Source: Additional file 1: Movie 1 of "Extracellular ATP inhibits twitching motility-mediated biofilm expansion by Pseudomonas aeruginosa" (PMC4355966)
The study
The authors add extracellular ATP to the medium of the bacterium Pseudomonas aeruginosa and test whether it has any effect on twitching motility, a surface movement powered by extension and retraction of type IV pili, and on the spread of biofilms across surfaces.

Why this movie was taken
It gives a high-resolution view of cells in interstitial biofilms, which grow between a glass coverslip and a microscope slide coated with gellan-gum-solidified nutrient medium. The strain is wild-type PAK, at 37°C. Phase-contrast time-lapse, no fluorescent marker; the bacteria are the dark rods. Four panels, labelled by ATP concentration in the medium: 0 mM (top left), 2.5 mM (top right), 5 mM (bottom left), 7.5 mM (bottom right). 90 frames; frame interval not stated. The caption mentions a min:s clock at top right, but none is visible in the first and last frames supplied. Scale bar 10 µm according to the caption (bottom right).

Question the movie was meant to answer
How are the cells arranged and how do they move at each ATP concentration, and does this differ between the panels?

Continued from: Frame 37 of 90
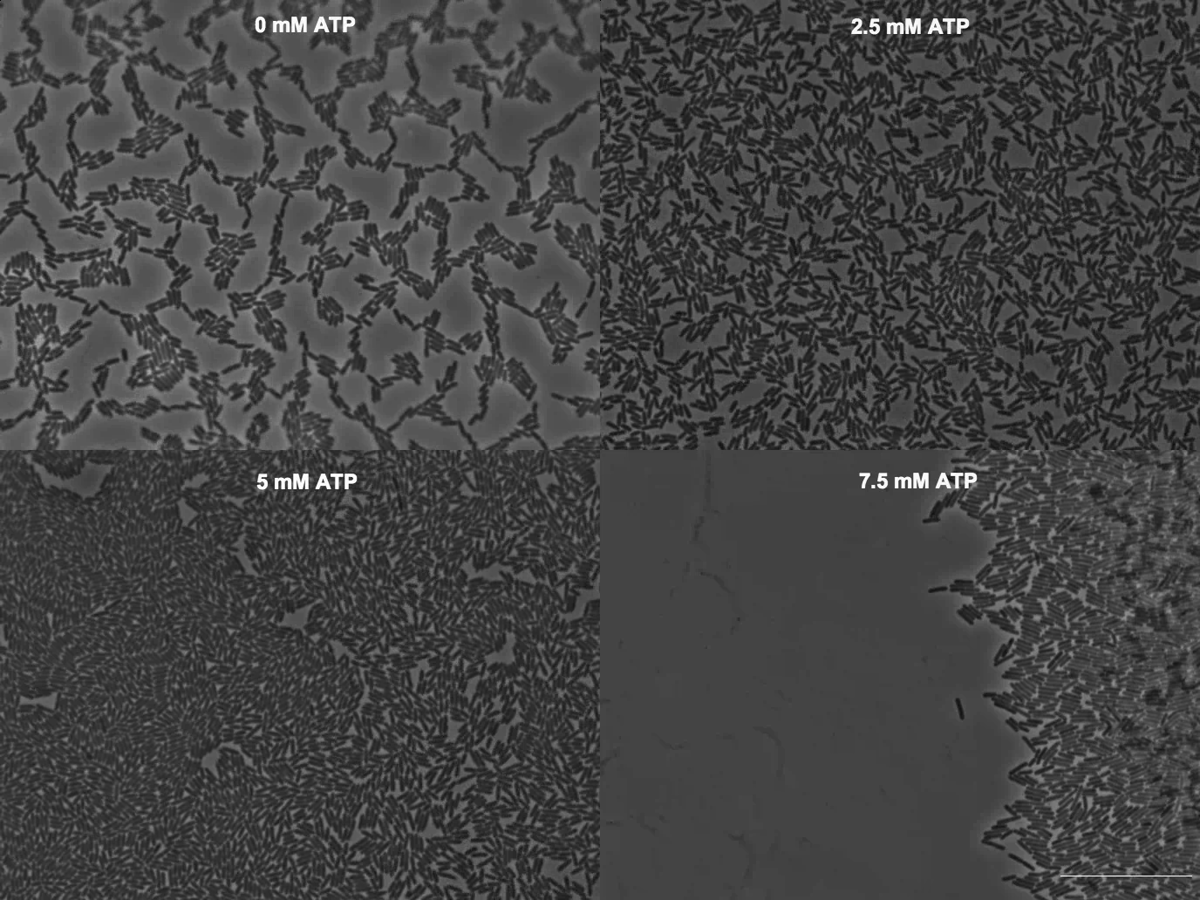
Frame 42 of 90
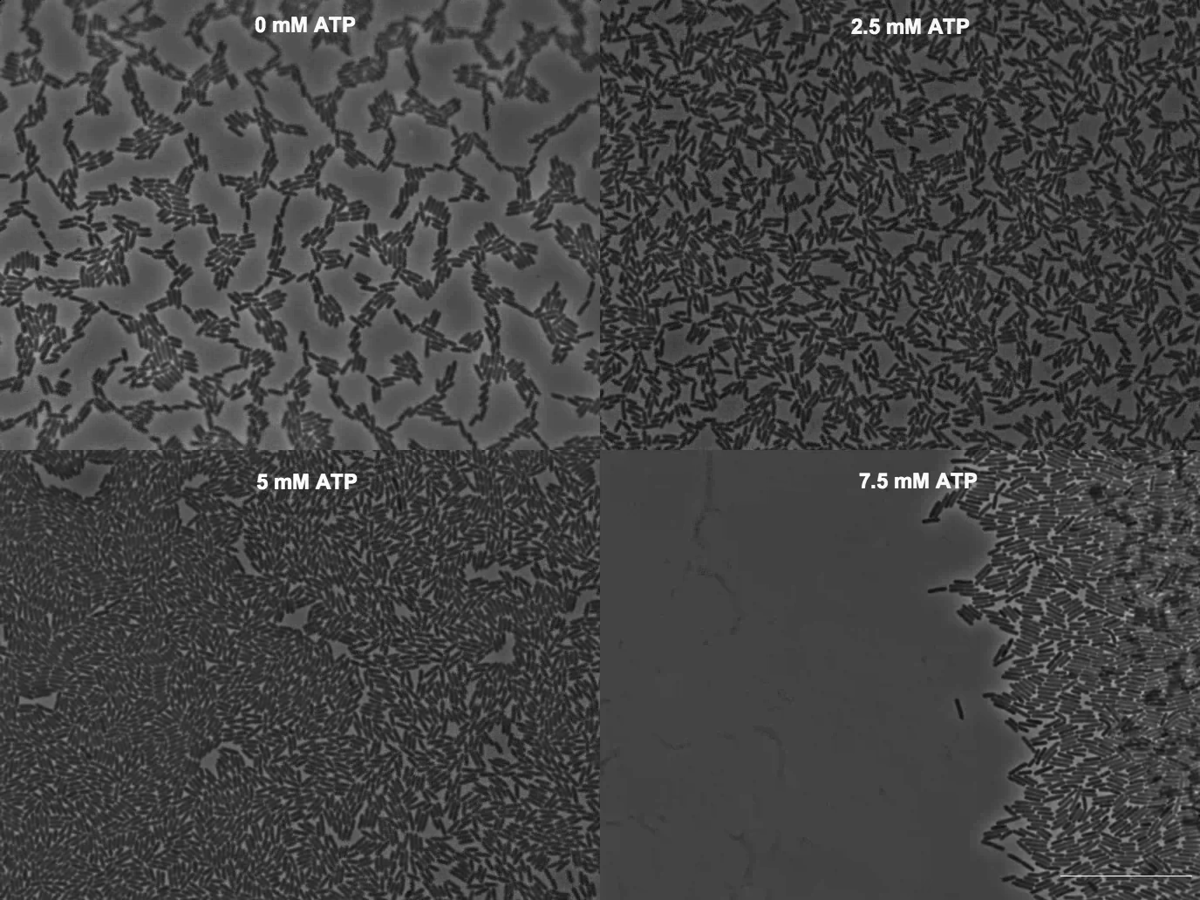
Without ATP, cells keep redrawing the weaker parts of their lattice while the larger packs hold. A small side-by-side cluster that lay in a clearing now connects through a short run of rods to a neighbouring chain. Elsewhere, a single-file stretch has shortened or broken, its neighbours are gathered into a denser pack, and a few rods are left apart in a clearing. Contacts are thus gained and lost over the same interval, with no common direction of travel. Cells probably pull on one another through pili as well as on the surface, so a chain can shorten into a pack, but pili are not visible here.

At 2.5 mM, cells still mix everywhere, though unevenly: the crowded patch persists as an arrangement, and a pocket containing a solitary rod lasts several frames while surrounding cells regroup. Even mobile cells apparently pause.

At 5 mM, the looser rods have parted around a new, wider pocket, so they too remain mobile. The larger gaps there and the front and lone rod at 7.5 mM remain fixed.

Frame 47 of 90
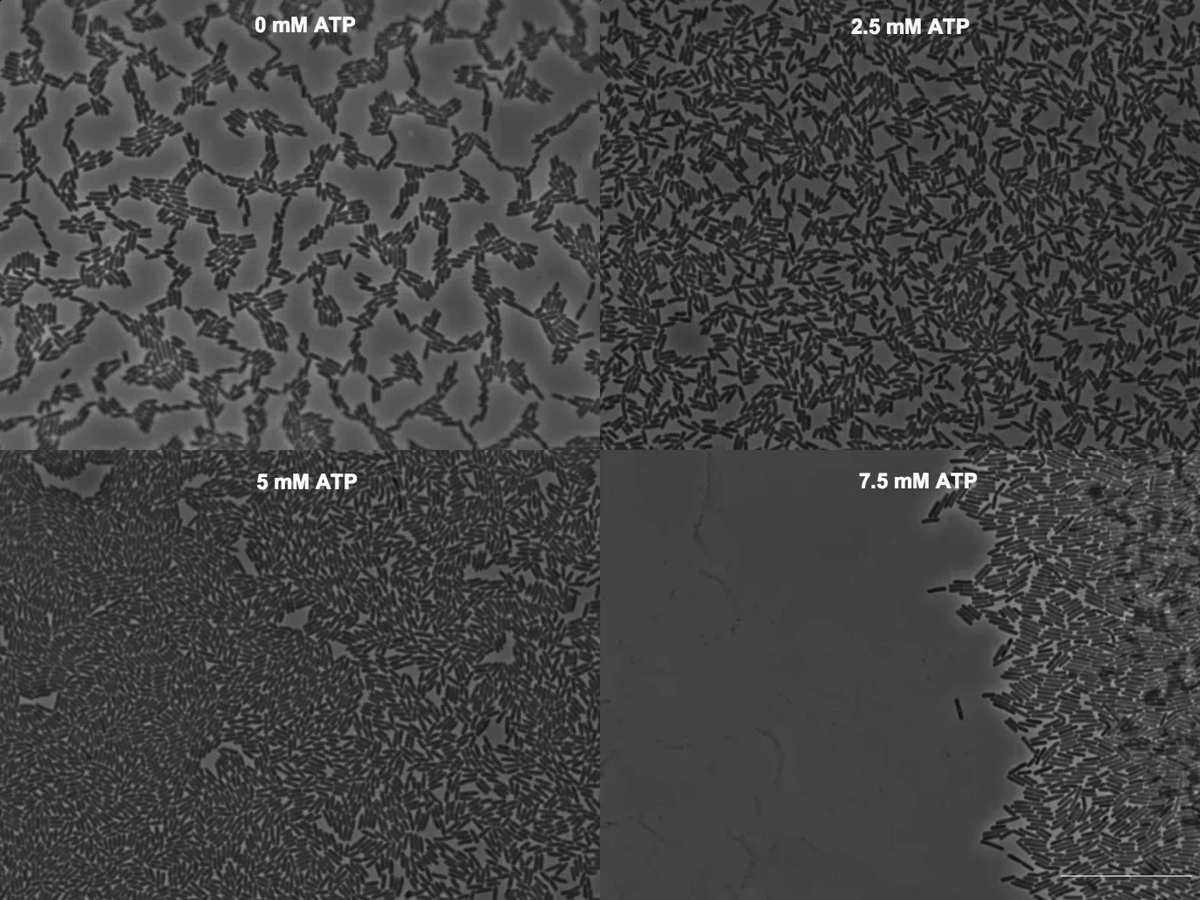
Without ATP, cells gather into side-by-side packs while the narrower connections around them change. The rods of one loose, branched group now lie together as a more compact pack within a clearing, and another pack nearby looks fuller, with a few separate rods left in neighbouring open ground. Most of the surrounding lattice keeps its shape. Lateral contact probably stabilises these packs, since it gives rods more surface to adhere along than end-to-end contact does, although drawn-in pili could also bring them together.

At 2.5 mM, mixing continues without a shared heading. A pocket near one side stays open and becomes rounder as the cells around its rim regroup, so bordering cells do not enter free space at once.

The looser 5 mM cells behave alike: one pocket stays open while rods around it change places. The larger gaps there, and the front and lone rod at 7.5 mM, again stay fixed.

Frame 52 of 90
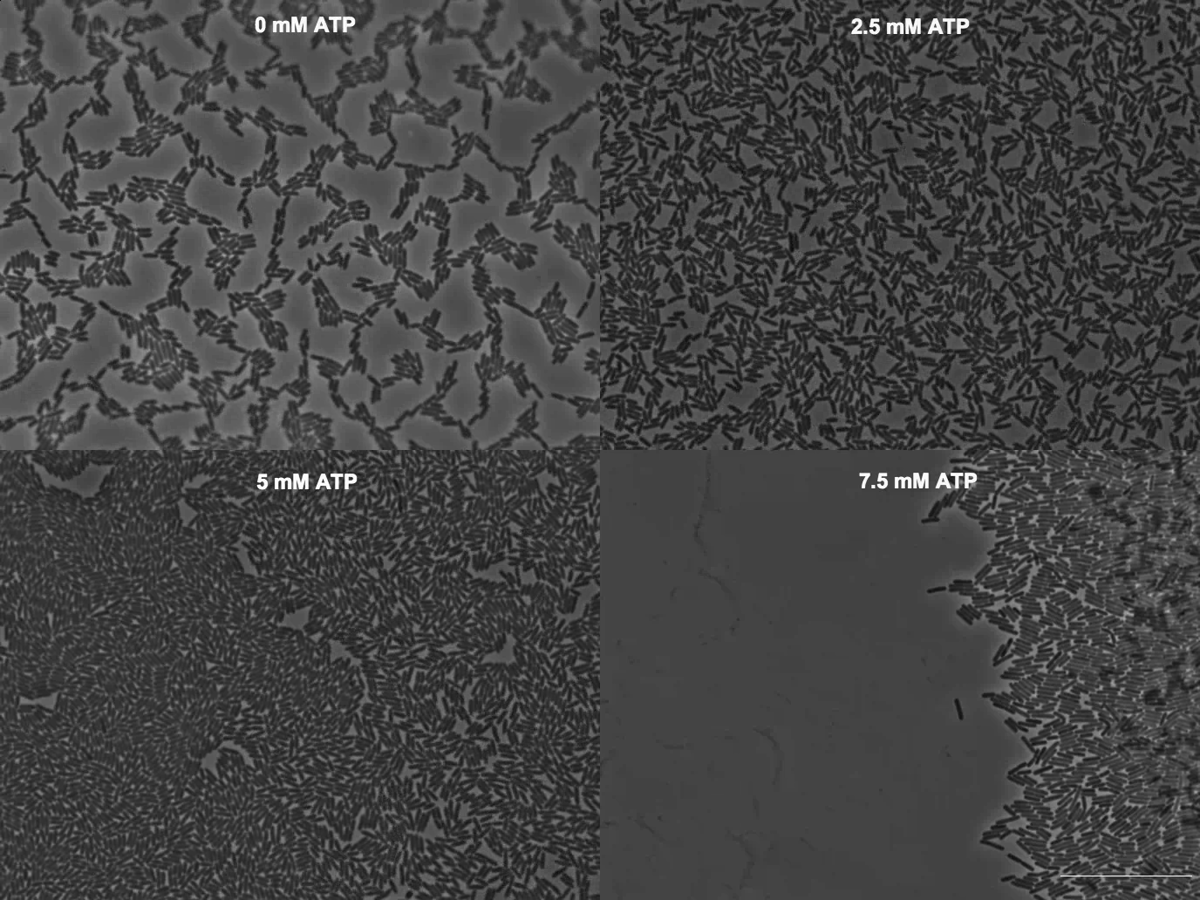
Without ATP, the lattice again yields at its narrow links. The run of rods joining one small pack to a neighbouring chain has opened, leaving the pack alone in its clearing, and a few loose rods now lie scattered near the middle of the network. A compact group nearby has drawn out into a longer, thinner file, so cells can string out of packs as well as gather into them. The larger packs mostly hold, probably through their side contacts.

At 2.5 mM, cells have moved into the rounded pocket that had stayed open, while new pockets appear elsewhere, so rods do enter free space, with a delay that varies.

At 5 mM, the looser rods keep mixing quickly: a pocket among them has broken up, and one gap along the edge of their region has lengthened. The gaps in the dense part persist, and its cells scarcely move. At 7.5 mM, the front and lone rod remain fixed.

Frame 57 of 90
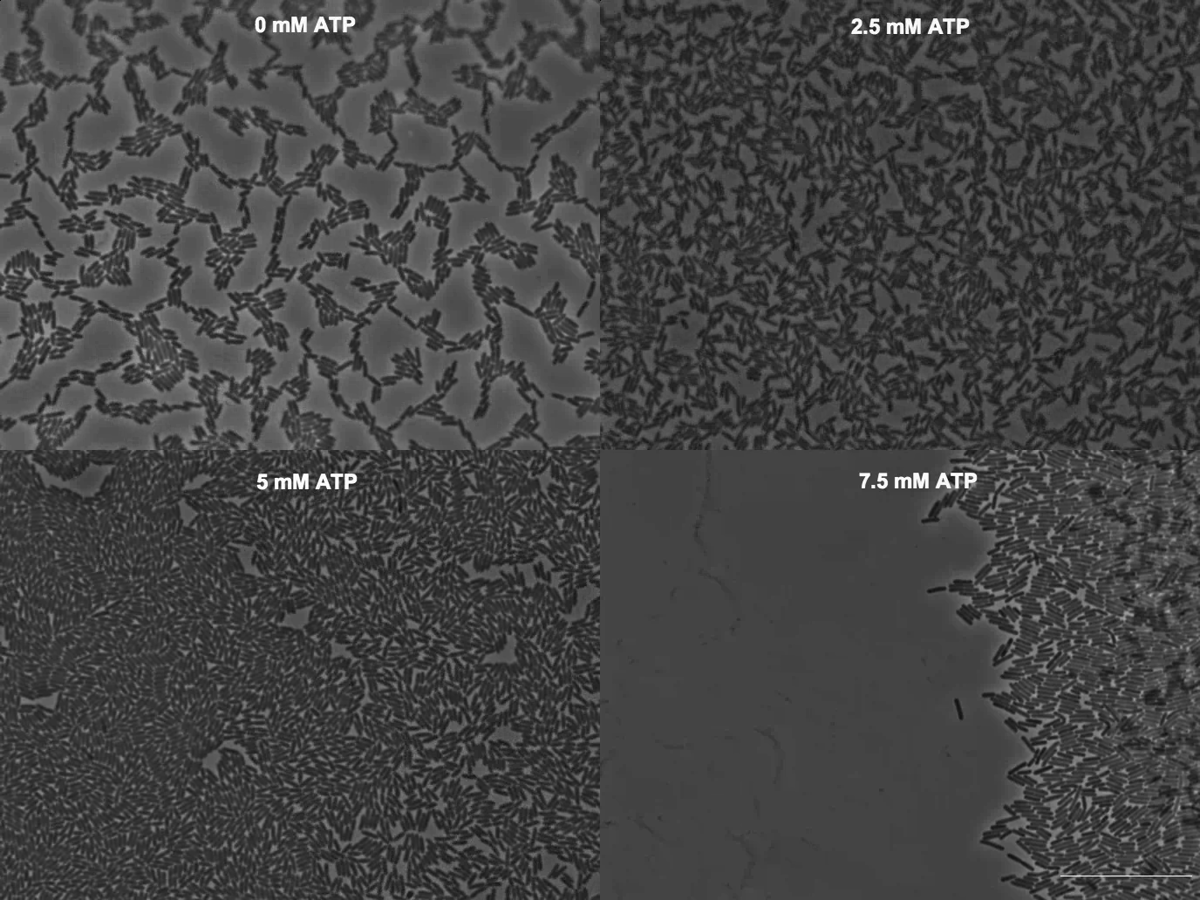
Without ATP, cells build a new link across a clearing. A run of rods strings out from the side of a large pack, gathers a small cluster partway across, and by the end reaches toward the group on the far side. Rods gripping one another end to end, each pulled by pili, would extend a chain this way. Elsewhere most packs and chains hold, while several scattered rods near the middle have gathered into a small side-by-side cluster and a pack near one side has spread into a broader fan of parallel rods.

At 2.5 mM, the cells still regroup without a common heading. One open pocket and the small stack of parallel rods beside it persist through the later part of the interval while other neighbours change places; the final loss of focus blurs individual rods, so it should not be read as slowing.

At 5 mM, the looser rods go on mixing as fast as before, and single cells now project into the gap that had lengthened. The dense part and the 7.5 mM front and lone rod stay fixed.

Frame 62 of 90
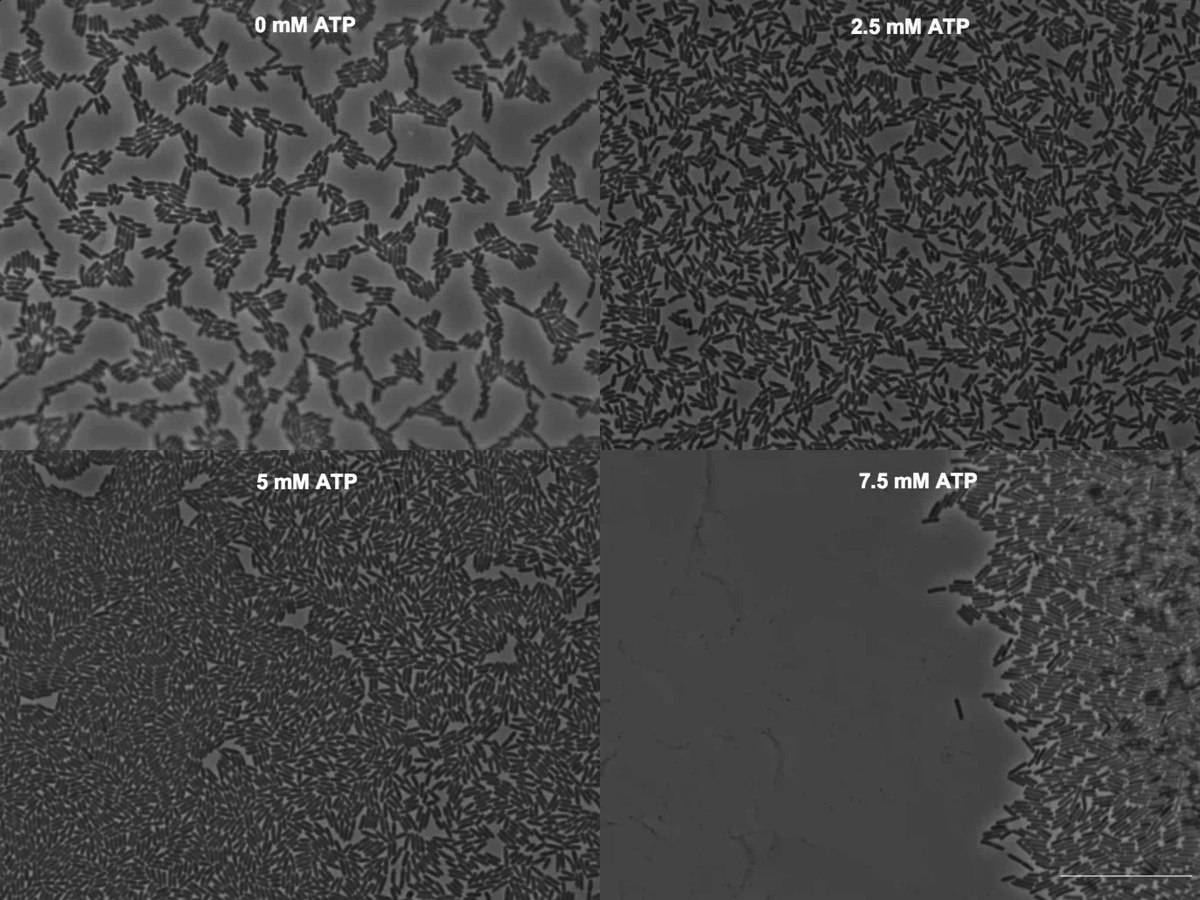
Without ATP, the new chain becomes a complete link: rods now run continuously from the large pack across the clearing to the group beyond, and for a time also join a neighbouring chain to enclose a small patch of open ground. The lattice can therefore gain a trail as well as lose one. Some of the link is already thickening into side-by-side rods, which probably steadies it. Most of the rest holds. One pack near the side looks bright and lumpy, but focus has softened there, so this does not establish stacking.

At 2.5 mM, rods still change neighbours and heading across the population now that focus has returned, so they did not stall during the blur. A narrow open pocket and a crowded patch near it keep roughly their places while rods pass in and out of the patch.

At 5 mM, the looser rods mix as before and reshape one elongated gap, while the dense sheet keeps its gaps. At 7.5 mM, the front and lone rod remain fixed; the softer interior is again optical. The cells there show neither advance nor visible growth.

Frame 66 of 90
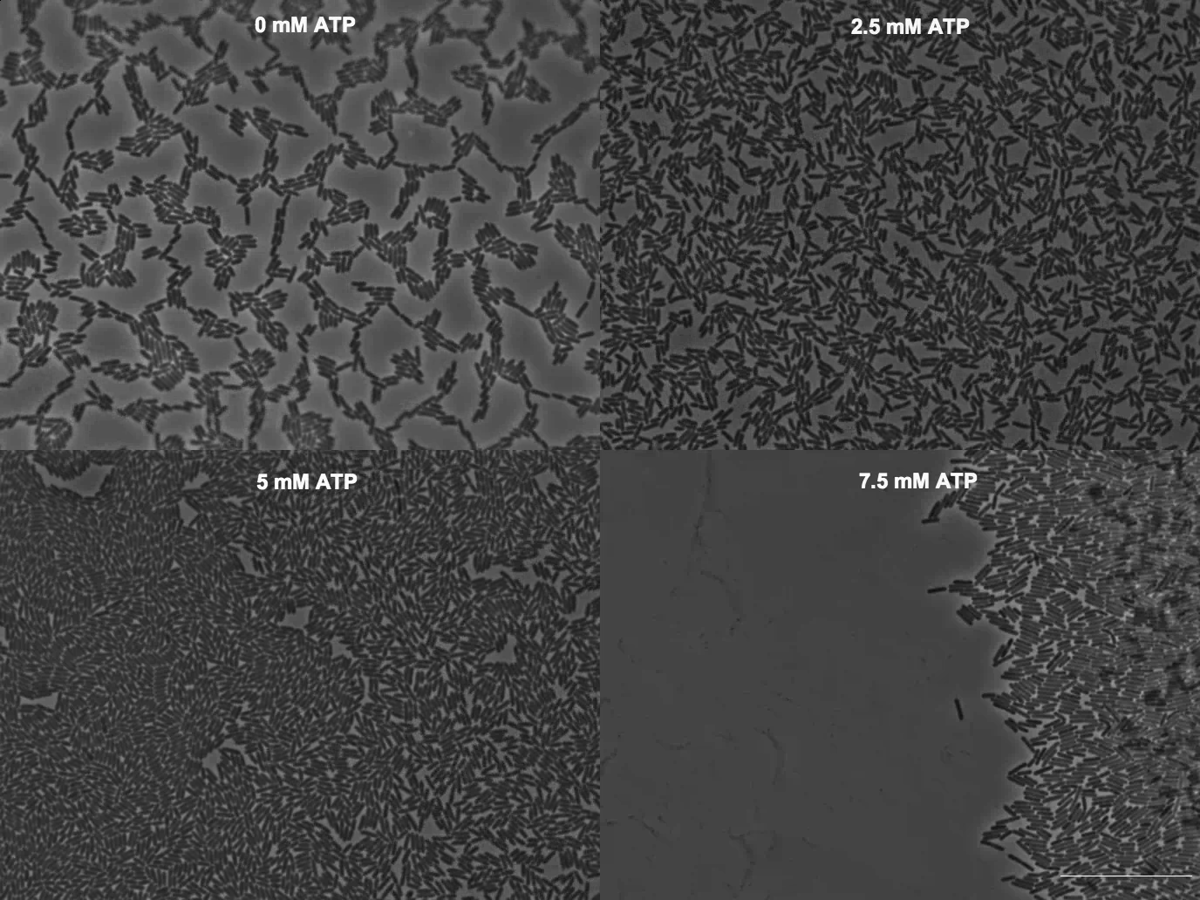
Without ATP, the recently built link across the clearing comes apart. Its middle opens, leaving one stretch as an arm of the large pack and another as a separate run of rods near the group beyond, so a thin trail lasts only a few frames where a pack lasts far longer. A loose, elongated pack near the middle of the lattice has drawn into a compact, rosette-like cluster in its clearing, which would fit cells being pulled together through pili or rods turning around their contacts. The pack that looked bright and lumpy shows separate rods now that focus has improved.

At 2.5 mM, most rods swap neighbours and headings. A crowded, roughly radial patch and the narrow pocket beside it hold their places, but rods inside the patch leave their positions about as often as those outside. Its pattern is probably remade by incoming cells meeting at similar angles, with no sign that the cells in it are jammed.

At 5 mM, the main gaps persist while the looser rods between them keep mixing. At 7.5 mM, the front, its projecting cells and the lone rod remain fixed.

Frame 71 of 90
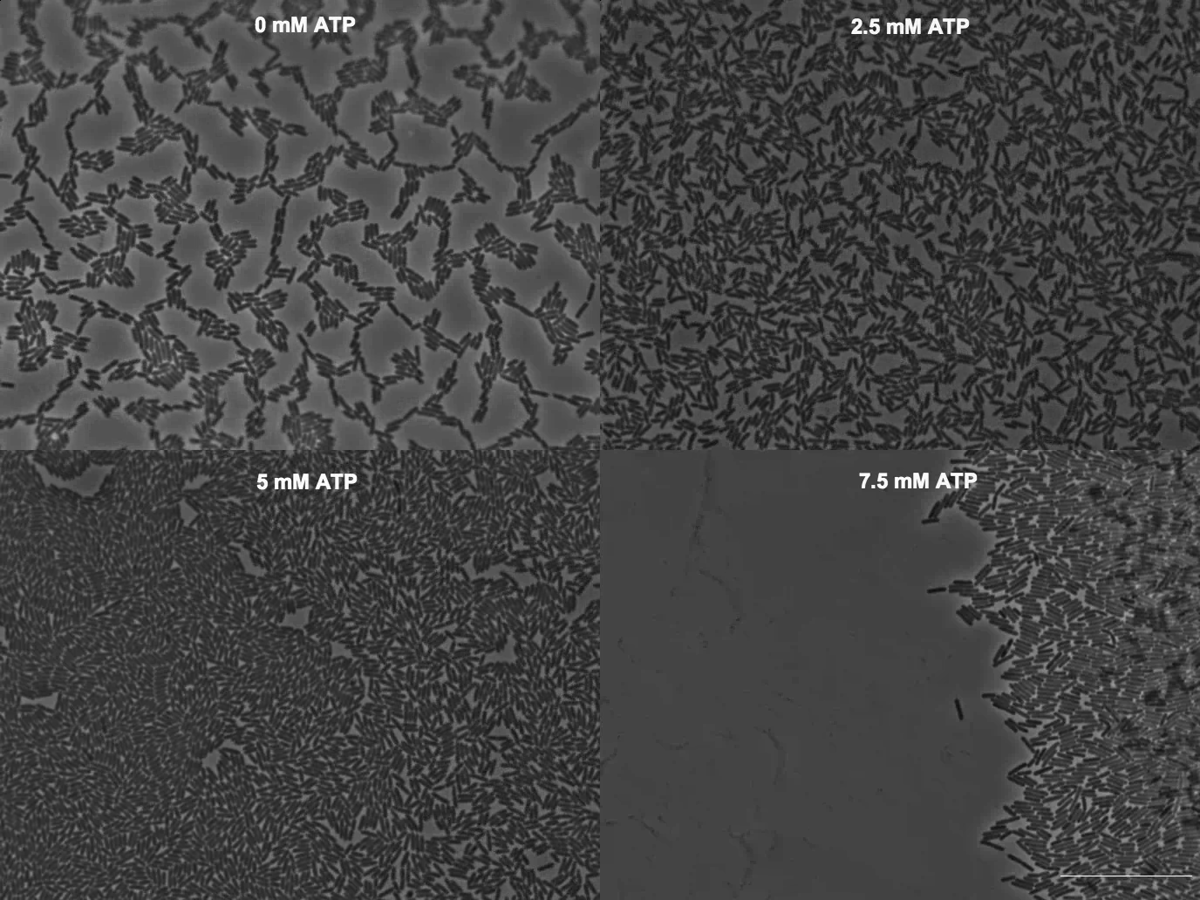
Without ATP, severed cells find new partners. The run of rods cut off in the clearing now reaches up toward a different pack, which has sent out rods to meet it, so a broken trail need not rejoin the same neighbour. The rosette-like cluster near the middle has tightened into a more parallel pack, and the loose, stepped rods of another group now lie closer together in a continuous run. This supports side contact as the more settled arrangement, while most of the lattice stays put.

At 2.5 mM, rods in the crowded patch keep their fan-like arrangement for most of the interval while its members exchange. It looks less distinct at the end, but focus has softened, so this does not show that it broke up. An open pocket nearby survives and parallel rods gather in a small raft elsewhere.

At 5 mM, one elongated gap in the looser region narrows slightly and the rods around it still change neighbours; the larger gaps persist. At 7.5 mM, the front and lone rod remain fixed.

